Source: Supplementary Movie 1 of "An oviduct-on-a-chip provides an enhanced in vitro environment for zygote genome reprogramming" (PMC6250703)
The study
The authors grow bovine oviduct epithelial cells (BOECs) on a porous membrane between two perfused compartments of a transparent PDMS microfluidic chip, give hormones from the lower (basolateral) side, and test how the cells behave and whether the chip can be used for fertilization and early embryo culture.

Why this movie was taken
The upper (apical) compartment was kept thin so that living cells, gametes and embryos could be imaged inside the chip. After 14 days of BOEC culture, washed frozen-thawed sperm were added to the chip and imaged live by laser scanning confocal microscopy (×20 objective). Red is MitoTracker, loaded into the sperm beforehand to mark the mid piece; blue is Hoechst 33342, marking the nuclei of both sperm and BOECs. Single two-colour panel with black side borders. The hormone condition, frame interval, duration and scale are not given. The first and last frames differ in apparent magnification, so the file may contain more than one field or clip; this is not stated.

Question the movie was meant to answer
Can sperm be followed live among the oviduct cells inside the chip, and what do they do there?

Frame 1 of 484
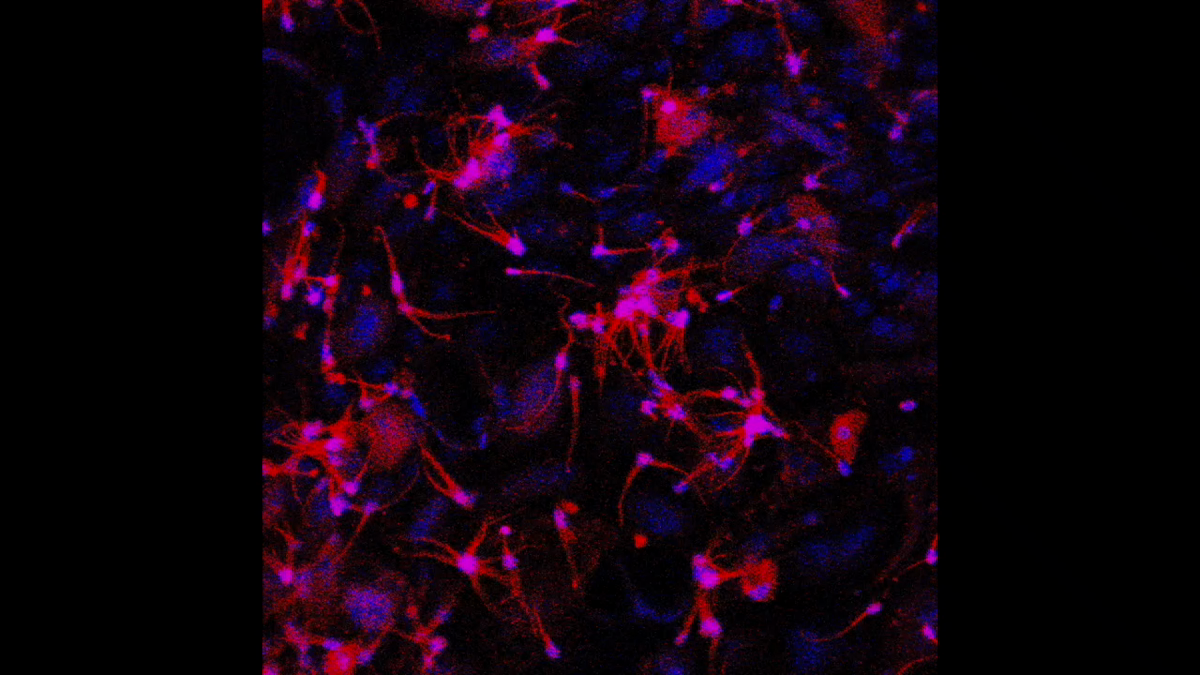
The oviduct epithelium here is a bovine monolayer on a porous membrane, with its apical face toward a thin fluid channel to which sperm have been added. In the cow, sperm bind by their heads to this lining, mainly to ciliated cells of the isthmus, through seminal plasma proteins that recognise fucose-containing glycans. The held sperm survive longer and are released as they capacitate and beat more forcefully. The experiment asks whether the chip's cells engage sperm similarly.

Many sperm already lie among the BOECs, whose larger, dimmer Hoechst-stained nuclei form the background. Several sperm sit alone, but many gather in rosettes, compact heads together and flagella splayed outward. This fits head-first attachment to shared sites, though head-to-head agglutination, common in washed thawed sperm, could look the same. Fanned flagella may be several tails, or one tail caught at successive positions as it beats during the scan; a single frame cannot show motility.

MitoTracker extends along much of the flagellum and overlaps the heads, so it is not confined to the mid piece here. It also fills a few rounded bodies and hazily labels some epithelial cells, probably through dye carried over from the sperm, although uptake of sperm material is possible.

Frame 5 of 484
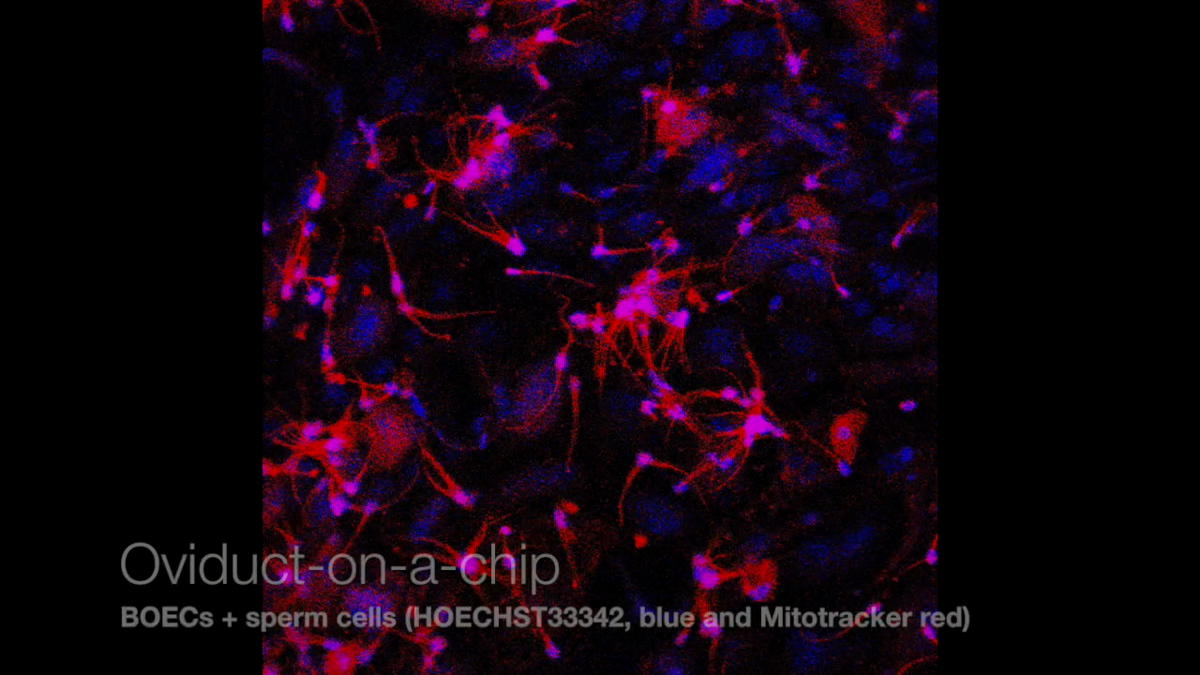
Neither the sperm nor the epithelium visibly changes over this interval. Every head, flagellum and BOEC nucleus keeps its position and form while only the title fades in, so this is most likely a single confocal scan held on screen.

The stillness therefore does not show that the sperm are immotile or firmly bound. Bovine sperm typically beat several times a second, and even a sperm tethered by its head would normally change flagellar shape between separate scans. The fanned tails in the rosettes remain unresolved between several sperm and one beating flagellum. Attachment to the oviduct cells and head-to-head agglutination also remain equally open, until new scans show whether heads stay anchored to the epithelium while tails move.

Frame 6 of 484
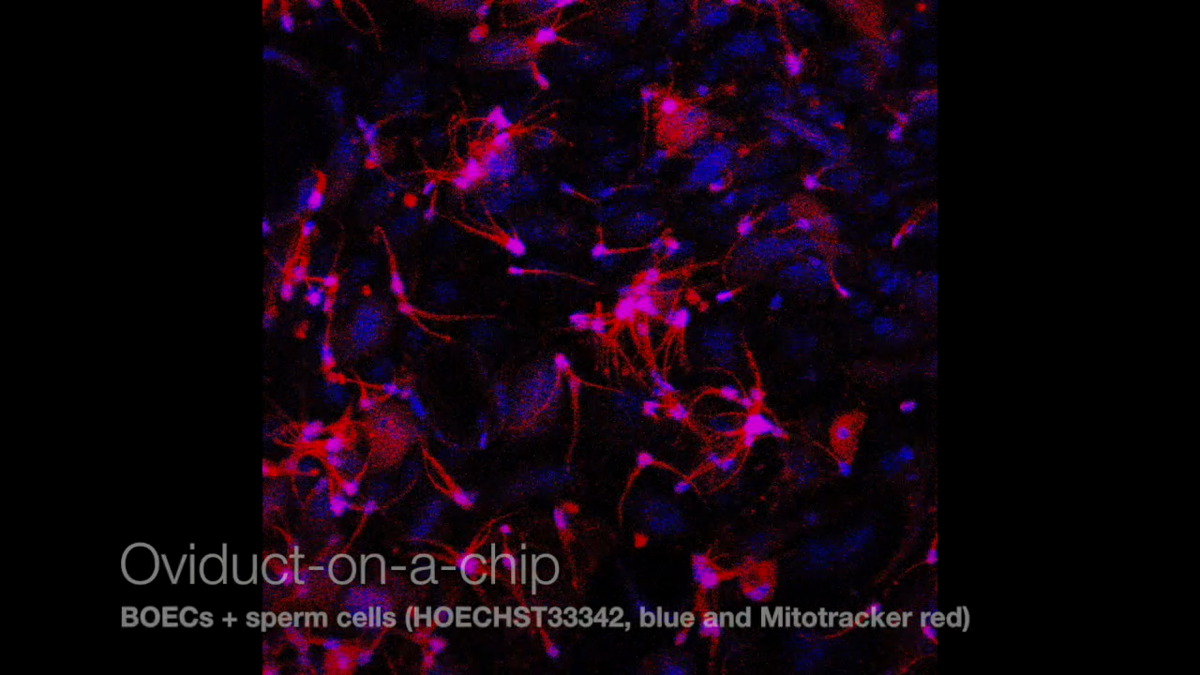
At least one sperm is alive and beating while its head stays held in place. Beside a large BOEC nucleus in the middle of the field, its head barely moves, but the thin process that pointed away from the epithelial cell toward the central rosette is gone, and one now extends from the opposite side of the head. The flagellum has most likely swung around a fixed head, powered by dynein sliding the axonemal microtubules, although a neighbour's tail moving through focus could look similar.

The tails below the central rosette also change shape while its heads stay clustered. This is the first new scan, so the earlier stillness was indeed a held image.

For the lone sperm, a fixed head with a moving tail favours tethering to the epithelium. The rosettes could still be agglutinated sperm. Many other tails keep their form, so those sperm may be weakly motile, dead or wholly stuck; two scans cannot say.

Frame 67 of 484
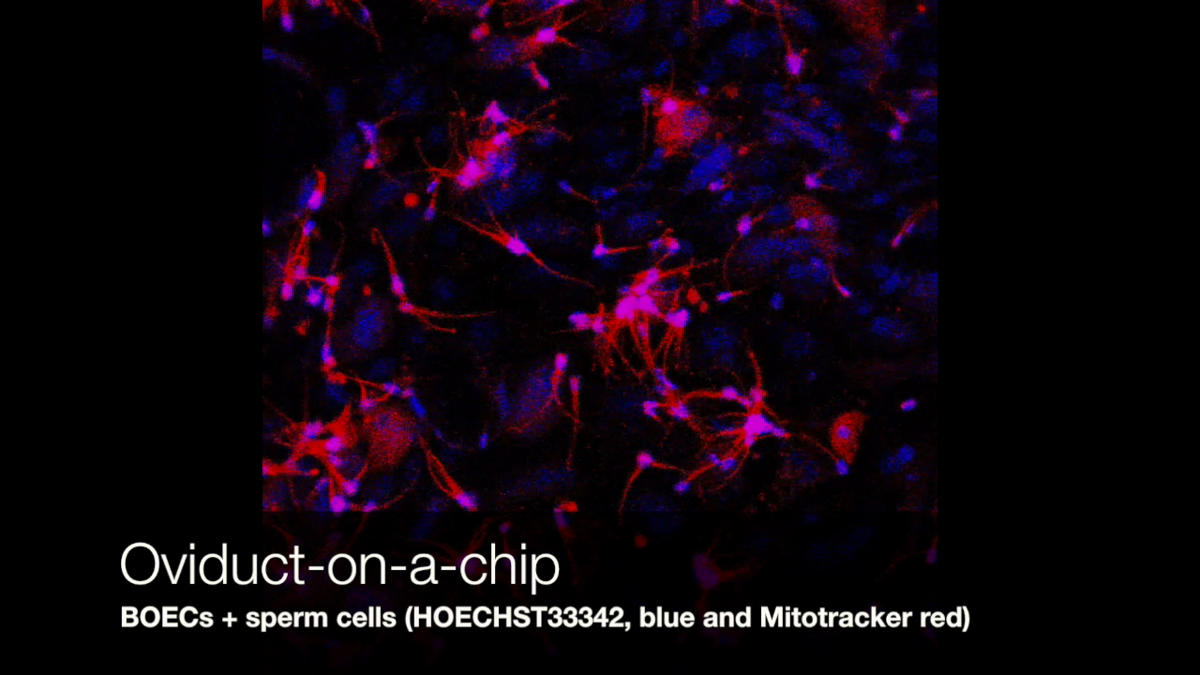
The sperm beside the large BOEC nucleus is clearly alive and tethered: its flagellum circles its nearly stationary head, moving round in the same sense from scan to scan. The tail passes down over the nucleus, out across the open gap, up, toward the central rosette, round the far side and down again. It makes just over two turns in fourteen scan steps, the first in about five and the second in about eight. Head-tethered human sperm also revolve around their attachment while beating much faster, because a slightly asymmetric beat gives a net turning force (PMC5680276). The zigzag along the tail in some scans probably records that faster beat. Scans slower than the beat could, however, give a false slow turn or a false direction. Its neighbour's straight tail hardly changes, so motility differs among adjacent sperm.

The sperm whose tail points into the central rosette swings its head steadily across a gap to a neighbouring head, meets it about a third of the way through, and ends overlapping it. The far end of its tail barely shifts, so it is pivoting. Weak bending, fluid or a sticky strand could move it, and overlap in one view need not mean binding.

Many rosette tails recur in the same places, so those fans are mostly several sperm, probably weakly motile or stuck. The epithelium shows no visible response.

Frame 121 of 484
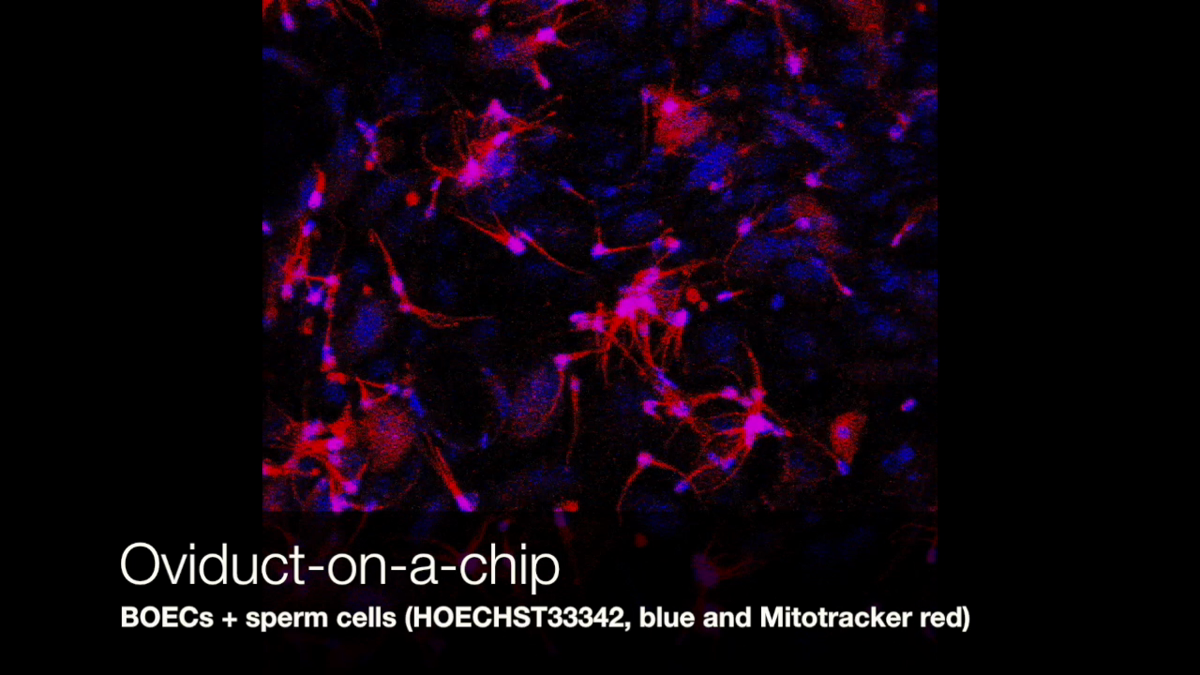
The tethered sperm beside the large BOEC nucleus starts a third turn in the same sense, more slowly, and does not complete it. Its tail arches over the nucleus, swings out and rises, then points into the central rosette and stays there for the last six scans. It may have snagged on the rosette's tails or paused, but scans slower than the beat could also catch it repeatedly in a similar phase. Dynein was evidently supplied with ATP during the turns, and the head attachment held throughout.

A second faint process stays along the nuclear edge while the tail moves, so it is probably another, quiet sperm bound at the same spot.

The sperm whose tail points into the central rosette carries its head across its neighbour's and out on the opposite side about halfway through the interval, then stays beside it. Since the start the head has moved about two head-lengths one way, while the far visible part of its tail has shifted only about half a head-length. The tail is bowed while the heads overlap and less so afterwards, as if the head dragged briefly. The heads therefore did not stay stuck together, which weakens the case for rosette growth there. The slow one-way swing around a restrained tail fits weak bending, fluid motion or elastic recoil. Rosette heads hold position, and the epithelium shows no visible response.

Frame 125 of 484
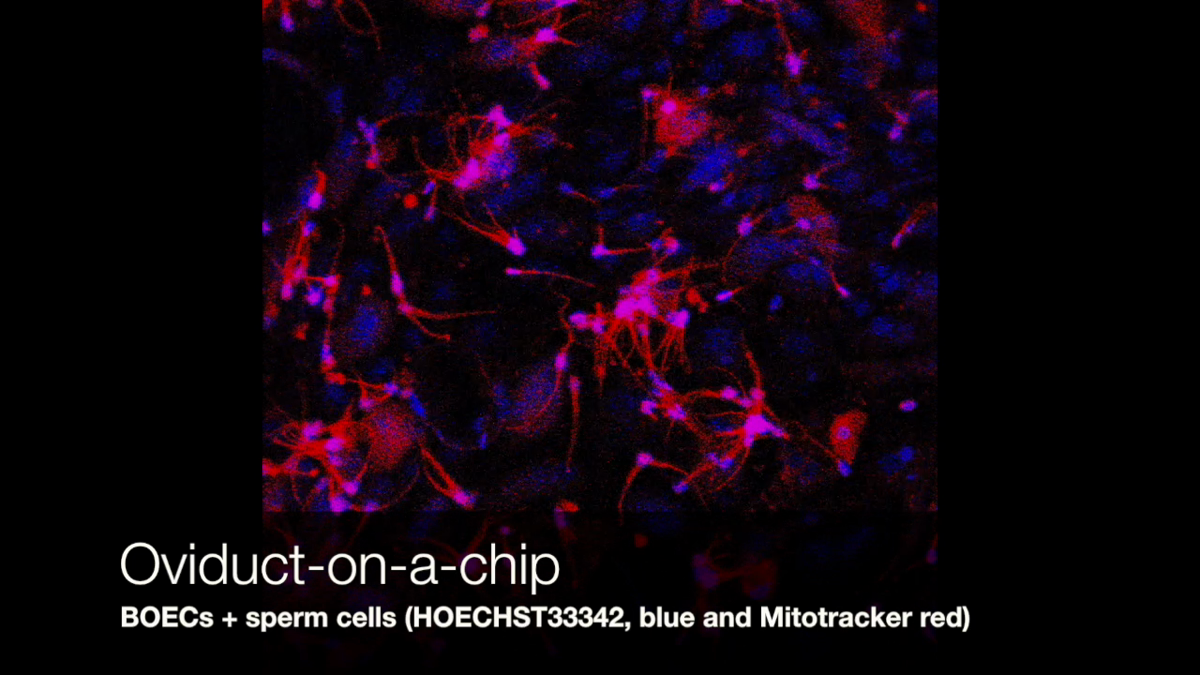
No sperm moves in this step: the recording starts again from its first scan. Every head, flagellum and even the background grain match the opening view, so the sudden changes are playback, not behaviour.

The sperm that had passed its neighbour's head has not come clear across the gap; it is simply shown again where it began. The tethered sperm beside the large BOEC nucleus has not been seen to free its tail from the central rosette either, so whether that tail was snagged, paused or repeatedly caught in one phase stays open. The rearranged tails in the rosettes likewise say nothing about motility here.

What the jump does show, by placing the last scan beside the first, is the net change over the sequence. One head has changed sides of its neighbour and one flagellum has turned about a held head, while the rosette heads and the BOEC nuclei stand where they stood at the start.

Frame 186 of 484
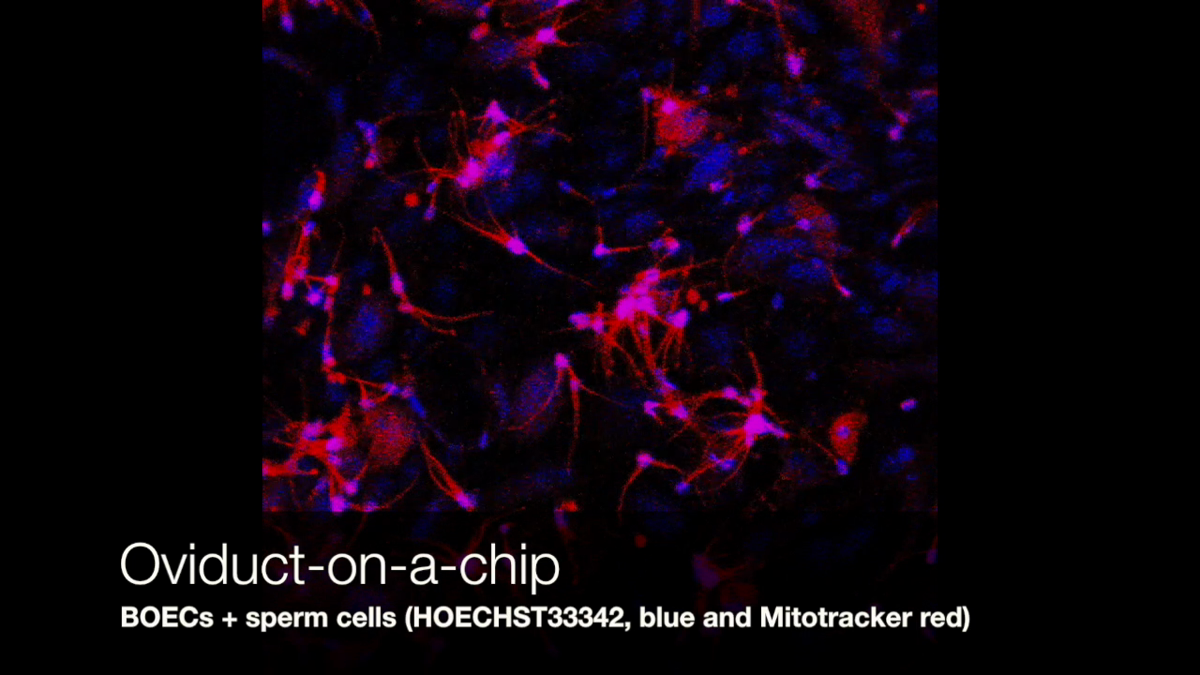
The sperm and epithelium do nothing new here: these are the opening scans shown again in the same order, down to the grain. The sperm whose tail points into the central rosette therefore does not return to its neighbour. Its head closes the gap and comes to overlap the other head once, in its original approach, and this is not a reunion or a second encounter. The far end of its tail again stays near one place, which is the same evidence for a pivot around a restrained tail, not added evidence.

The same holds for the tethered sperm beside the large BOEC nucleus. Its tail passes over the nucleus, out, up, toward the rosette, round the far side and down in the same two turns already described, around a head that holds. These turns cannot be counted as longer survival, sustained beating or longer retention. The epithelium, again, shows no visible response.

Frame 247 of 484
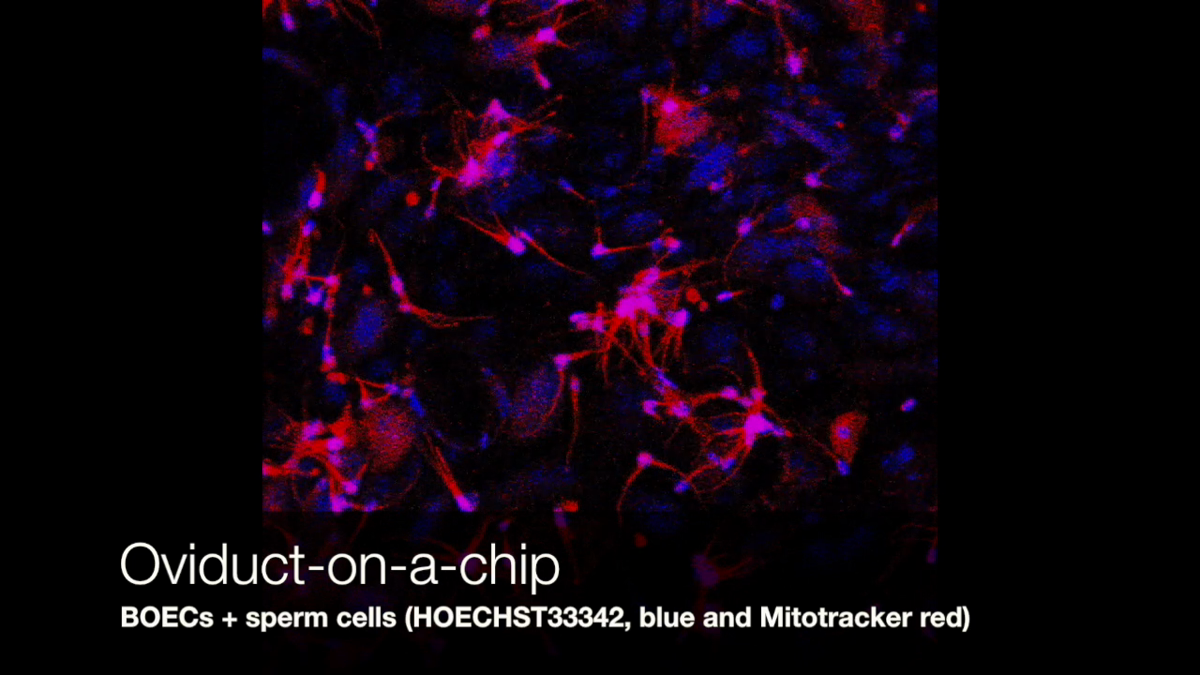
The replay runs to its end, so nothing here is new behaviour by any sperm or oviduct cell. The tethered sperm beside the large BOEC nucleus is shown again making its slow, incomplete third turn, arching over the nucleus, swinging out, rising and then pointing into the central rosette for the last six scans. Because this is the same event, it gives no further evidence that the tail is drawn to or repeatedly caught by the rosette.

The sperm whose tail points into the rosette again slides its head across its neighbour's and out on the other side, where it stays. That single one-way passage remains the only head contact made and lost in this field, and it contrasts with the tethered head, which held against a moving flagellum.

The whole first recording thus contains twenty-nine distinct scans, shown twice. Rosette heads and the epithelium show no net change across them.

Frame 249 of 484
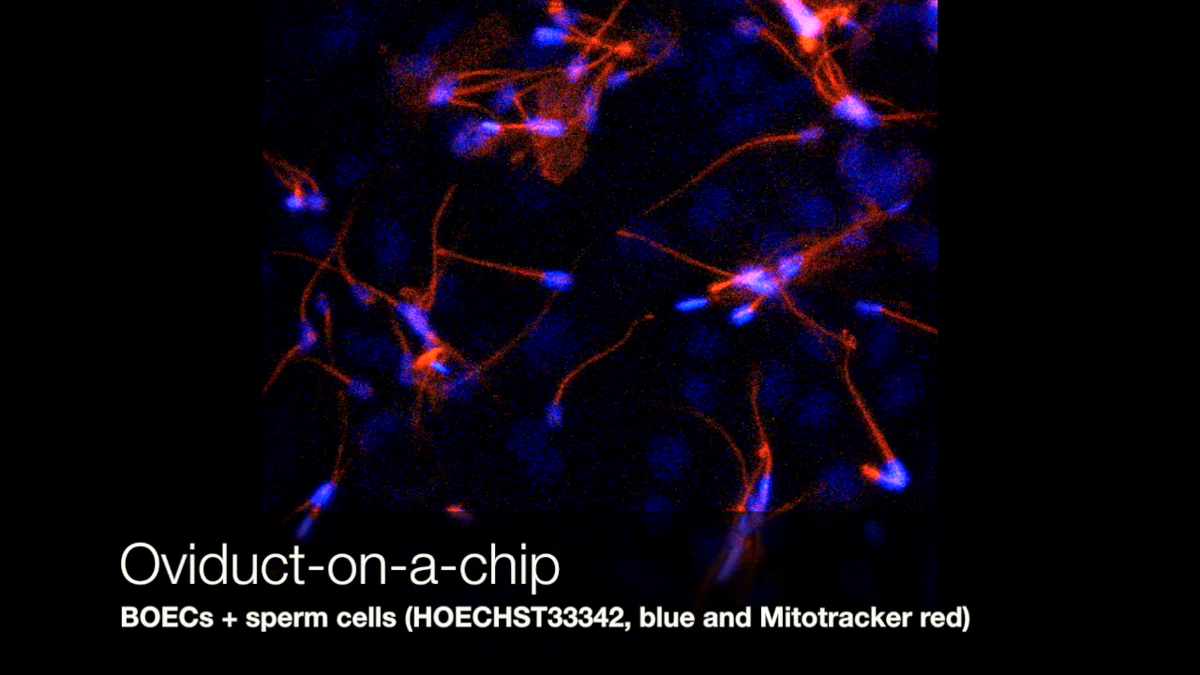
The sperm did not disperse: the movie cuts to another, more magnified recording, with heads about 1.7 times longer on screen. It is probably a different field, so none of these cells can be matched to the earlier ones and no time course links the two.

Here too, sperm occur both alone and in small clusters with their heads together and flagella pointing outward. One group lies over a BOEC hazily labelled by MitoTracker, as expected if sperm share attachment sites, although agglutination still fits. Flagella also cross or meet away from the heads, so tail contact may restrain some sperm, as I suggested for the pivoting one.

MitoTracker now picks out the mid piece: on the lone sperm below the central group it is about twice as strong over the first one and a half head-lengths of tail, roughly the extent expected of a bovine mid piece, and then drops. A dimmer signal continues to about five head-lengths, and other tails fade more gradually, so the dye is enriched in the mid piece but not confined to it. Several lone heads show mostly Hoechst, so the earlier head overlap was probably partly blur or display settings. The dim BOEC nuclei probably lie below the sperm's focal plane. Motility here needs further scans.

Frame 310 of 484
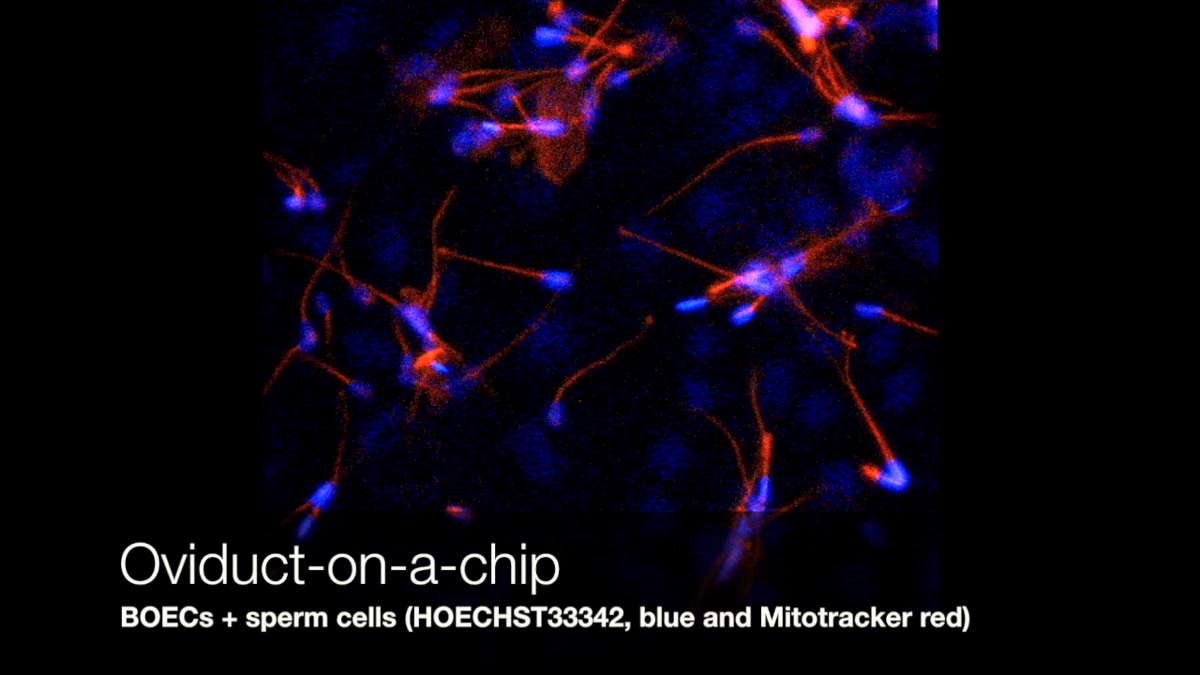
Nearly all the sperm in this field hold their places and shapes: no head leaves its cluster or the epithelium, and none circles like the tethered sperm in the first recording. A few flagella do move.

In the lower cluster a thin flagellum bends and straightens rhythmically, coming back to the same curve about every six scans, twice in this interval. Beside it, a strongly labelled segment next to a head, probably a bent mid piece, lengthens and shortens, and later alternates between long and short in successive scans. A regular rhythm confined to this cluster points to weak dynein-driven beating rather than drift or thermal bending, although scans slower than the beat cannot give its frequency. The lone sperm below the central group keeps its tail arched near the head, except for one scan in which the base straightens, a bend appears nearer the tip and the tip shifts.

The quiet sperm may be cryodamaged, stuck along their tails, or bound and alive; in cow oviduct tissue, bound sperm range from actively beating to lagging and immotile (PMC7536416). MitoTracker cannot decide, since many forms persist after mitochondria fail. The persistent clusters remain compatible with agglutination, and the BOECs show no visible response.

